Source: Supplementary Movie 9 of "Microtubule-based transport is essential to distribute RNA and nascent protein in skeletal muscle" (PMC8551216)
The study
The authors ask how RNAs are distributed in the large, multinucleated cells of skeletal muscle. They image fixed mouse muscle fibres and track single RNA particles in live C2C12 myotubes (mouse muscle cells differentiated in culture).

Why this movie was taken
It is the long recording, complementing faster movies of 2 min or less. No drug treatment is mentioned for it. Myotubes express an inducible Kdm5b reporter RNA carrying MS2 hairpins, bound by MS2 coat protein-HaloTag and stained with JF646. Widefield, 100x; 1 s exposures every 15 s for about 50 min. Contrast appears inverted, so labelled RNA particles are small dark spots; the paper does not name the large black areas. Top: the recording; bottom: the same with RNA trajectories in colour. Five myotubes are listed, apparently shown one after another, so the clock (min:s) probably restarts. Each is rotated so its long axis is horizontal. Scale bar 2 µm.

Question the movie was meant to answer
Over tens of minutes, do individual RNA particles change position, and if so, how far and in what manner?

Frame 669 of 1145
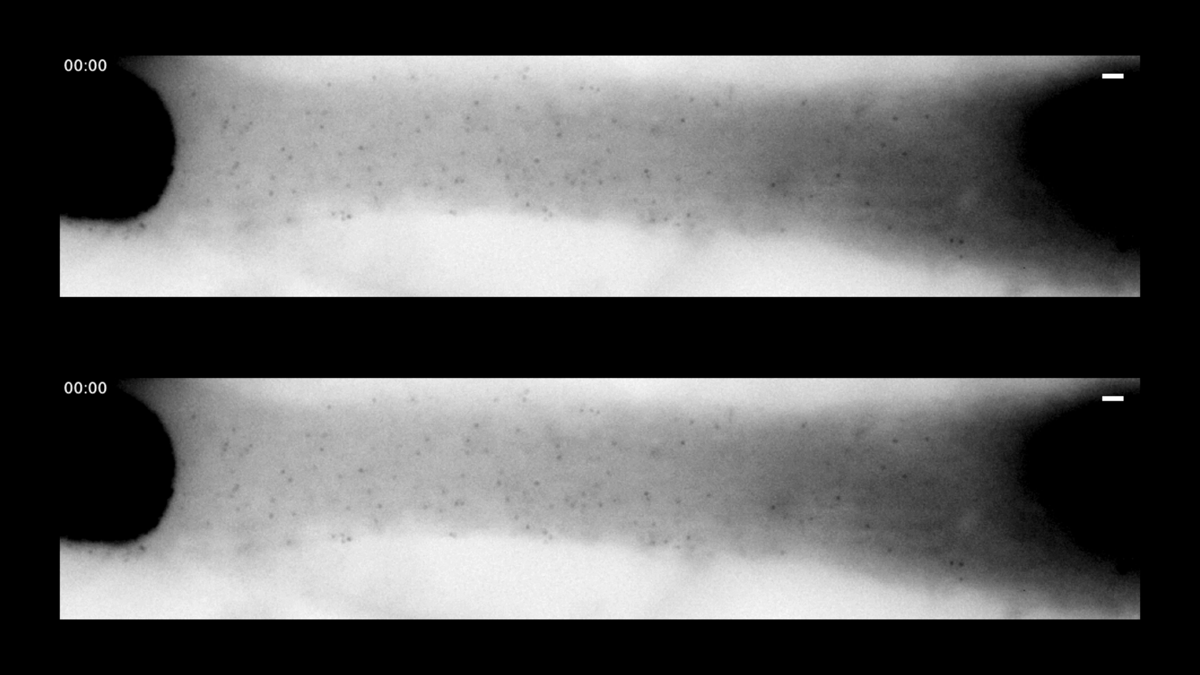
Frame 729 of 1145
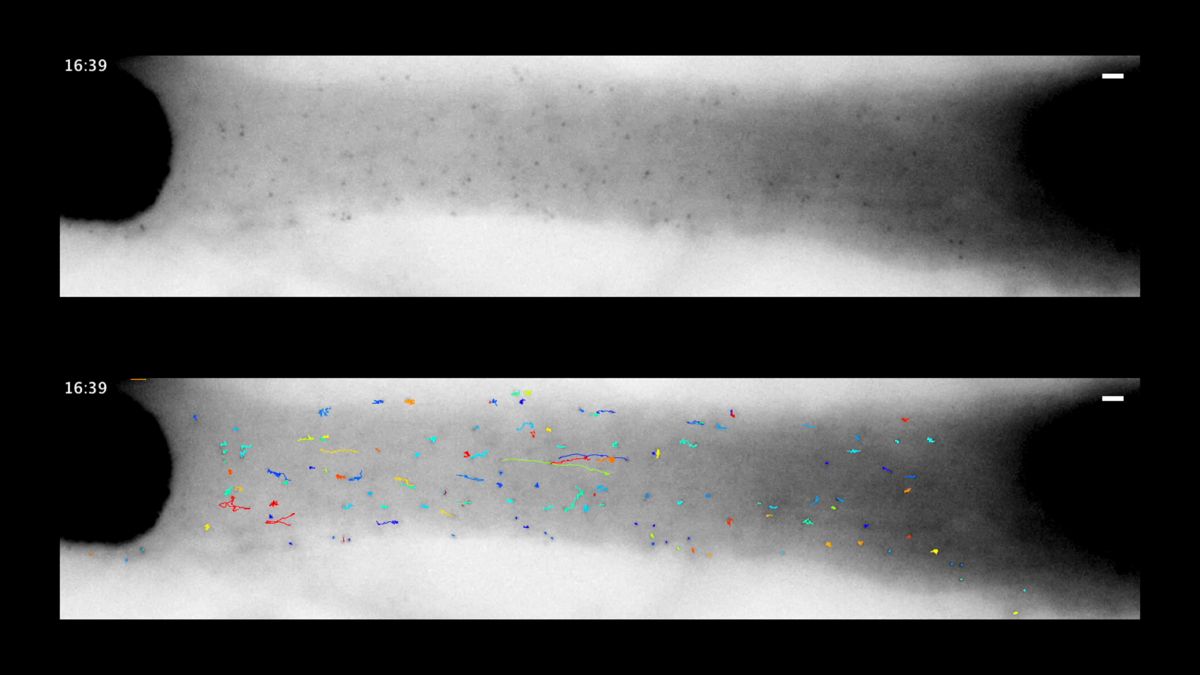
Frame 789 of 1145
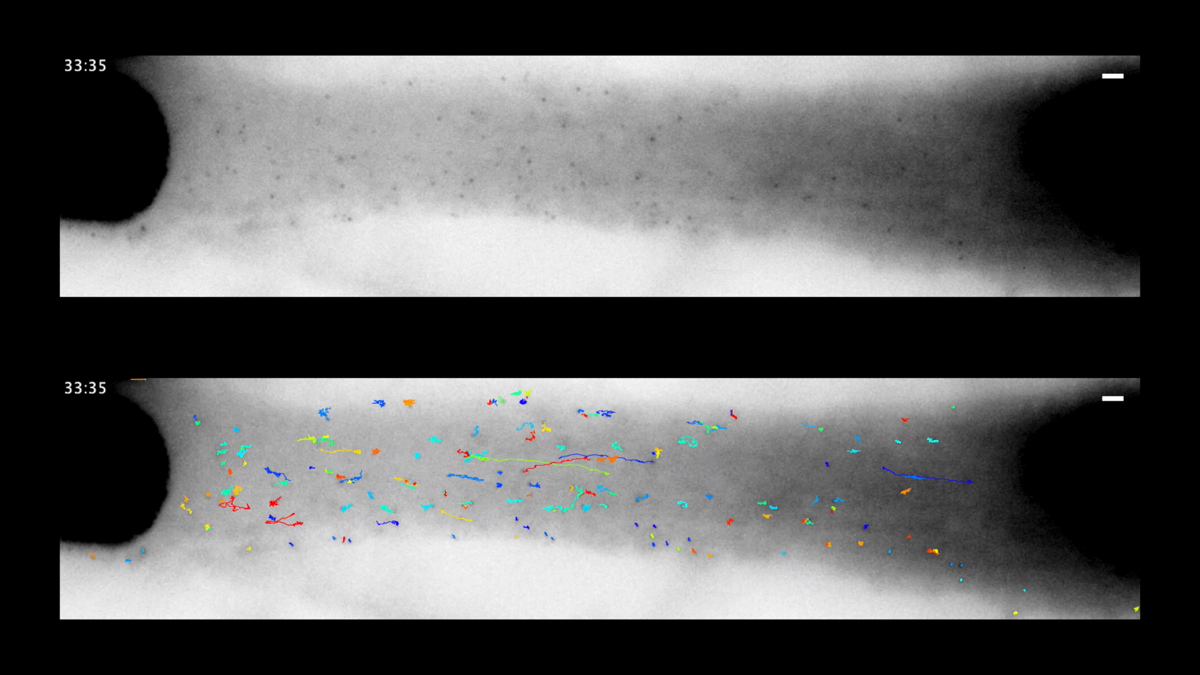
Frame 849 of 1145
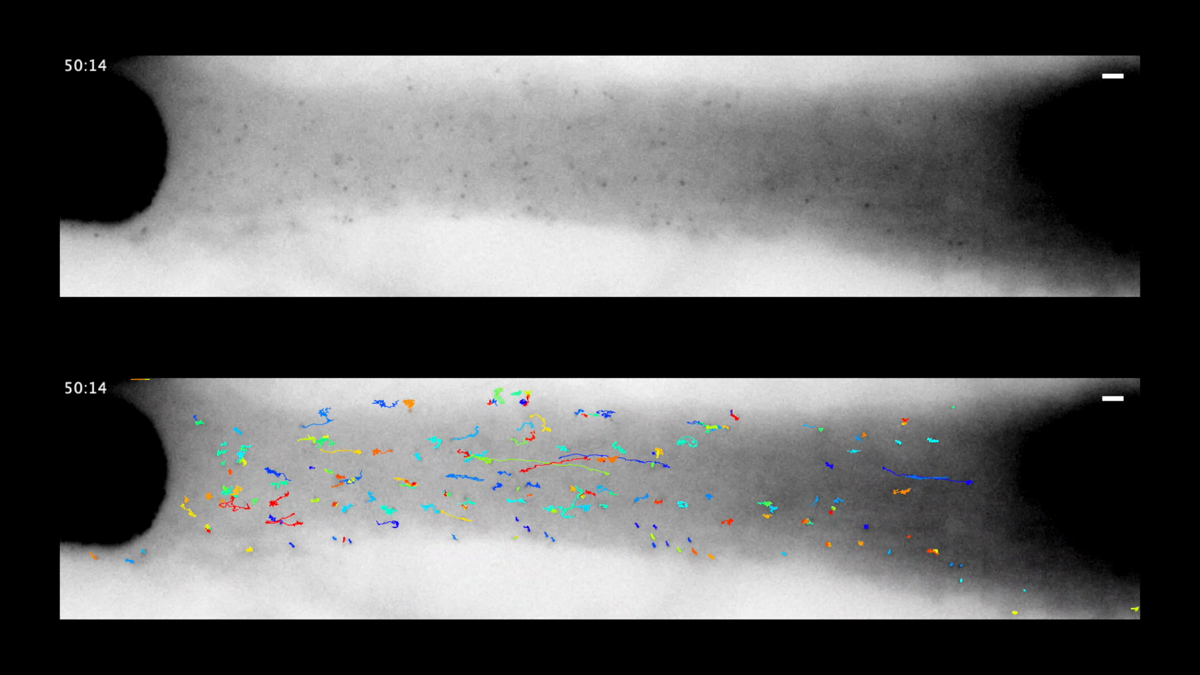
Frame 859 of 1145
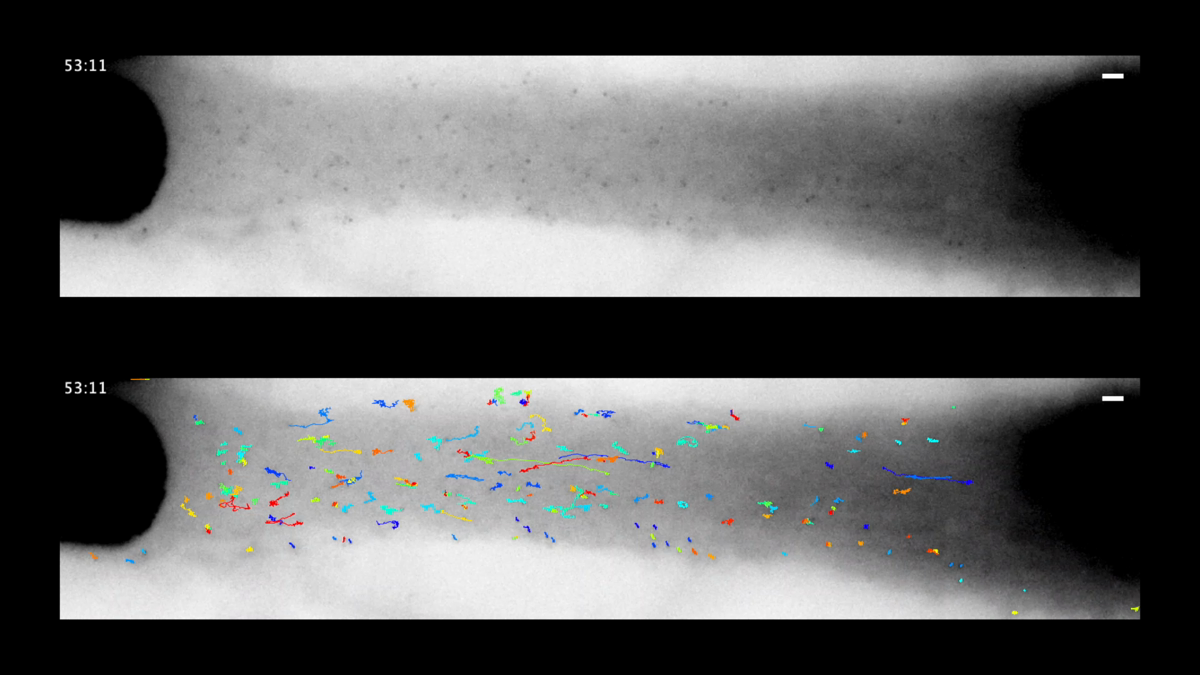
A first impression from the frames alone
Single RNAs rest for 8 to about 40 min, then abruptly leave and travel lengthwise. Frames show: spots followed through the switch leave rest at about 8, 20, 39 and 44 min (myotube 3) and about 21 and 35 min (myotube 4), then cover about 2-14 µm. Established knowledge: mRNPs can alternate between anchored, diffusive and motor-driven states. Inference: confinement is a reversible state with a broad waiting-time distribution, and the rare release may set how far RNA spreads. The scattered departure times are what a slow stochastic release would give, but a change in translation, a tether breaking or a passing microtubule tip could each be the trigger. Recordings of 2 min would class most of these RNAs as immobile.

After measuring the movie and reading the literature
Muscle RNAs rest long, then creep slowly lengthwise
In cultured muscle cells, four single RNA particles, in two of the four cells shown, were seen to sit nearly still for about 8 to 21 minutes and then set off along the cell in a slow creep of about 11-16 nanometres per second that covered about 4-13 micrometres.

Three tests that this claim needs could not be made: a long recording in nocodazole, labelled microtubules or organelles, and faster sampling through a departure. Cause and trigger therefore stay untested.

What is seen is that some RNA particles rest for many minutes and then leave along the cell's long axis. I found this clearly in 4 spots, 2 in each of myotubes 3 and 4, and not in myotubes 1 and 2. I used the unmarked upper panels because the paper's tracks were partly linked by hand. In myotube 3 one spot rests until 8.4 min and then moves about 13 µm by about 21 min; another rests to about 20 min, moves 6.9 µm and rests again. In myotube 4 one rests 21 min, moves 3.7 µm and rests; another leaves at 33 min. Three of the rests were under way when recording began. The automatic tracker linked rest to run in 2 of the 4 and broke the longest run in two; the rest depends on guided kymographs.

The departure is sharp in most, but travel is slow, 11-16 nm/s, against the paper's 0.63 µm/s for processive runs and 0.11 µm/s for crawling of at most 4 µm. It may still be the crawling state, scored differently, or fast bouts averaged by slow sampling.

Drift is below 1 µm, travellers pass stationary spots, and no runs occur across the fibre. Against this, a few run frames are faint, shuffled tracks give about a third as many runs, so the shorter ones may be chance, and one traveller's identity after meeting another spot is inferred.

In short movies, lengthwise moves occur in 66 of 538 tracks in 5 of 5 untreated myotubes and in 2 of 213 with nocodazole. That supports microtubule dependence of short moves; for the long runs it is inference.

The 'broad waiting-time distribution' is not shown. Exit from a 1 µm zone runs near 1% per minute after the first 5 min, lower before. The paper's own 2 min and 50 min fractions instead imply faster early loss, so a mixed or anchored population remains possible.

The paper already reports that fewer RNAs stay stationary over 50 min and that crawlers rest part of the time. It gives no departure times or long-run speeds in what I read. Rest-and-run transport is described for neurons (PMC5783941, not opened). I class this as a new case of a known kind.

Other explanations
Tracker joins two different spots: about 5% for the 8 and 34 min cases, about 10-15% for the 20 and 21 min cases, where the automatic tracker did not link rest to run. In the 20 min case the runner meets a second spot at about 22 min and one of the two goes on, so identity after that is inferred.

Focus change or bulk drift: under 5%; neighbours stay and median contrast is kept, though some run frames are faint.

Riding on a sliding or growing microtubule or a slow organelle, rather than a motor walking: about 35% as the mechanism; untested.

Same state as the paper's 'crawling': about 50%. Its speed was the maximum over any 10 points at more than 1 frame/s, which jitter would inflate (inference).

Anchored subset plus mobile subset, as the authors suggest: not excluded, and favoured by their own 2 min and 50 min fractions.

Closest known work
PMC8551216, the source, is the only paper I opened and the nearest opened one: same data, movement against rest over 50 min, crawling with rests, no directed motion in nocodazole. Left as new: timed departures of individual particles and slow runs of 7-13 µm at 14-16 nm/s (2 spots), beyond the 4 µm crawling maximum.

Not opened, abstract openings only: PMC5783941, neuronal mRNPs alternating motor-driven runs and static localization as an aging Lévy walk, same rest-and-run in another cell type; PMC10946522, same model for β-actin and Arc mRNPs; PMC10256740, motile and anchored MBNL granules in neurons and myoblasts; PMC13015778, proposed cargo co-migration with moving microtubules.

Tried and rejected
A first automatic ridge trace jumped between neighbouring spots and was replaced by waypoint-guided fits; these are guided by eye, and cases E and G and the early part of the upper-margin case failed as rest-to-run fits. Bulk drift and focus loss were tested and rejected. The run detector's shorter events are not clearly above shuffled tracks. The first-exit hazard did not show the broad waiting times claimed, but cannot settle a single rate either. MOESM4 was opened by mistake (fixed tissue). The MCP-only control movie was not opened. No dwell-time distribution could be made, since most rests begin or end outside the recording. No tool calls remained for further tests after the request to recheck.

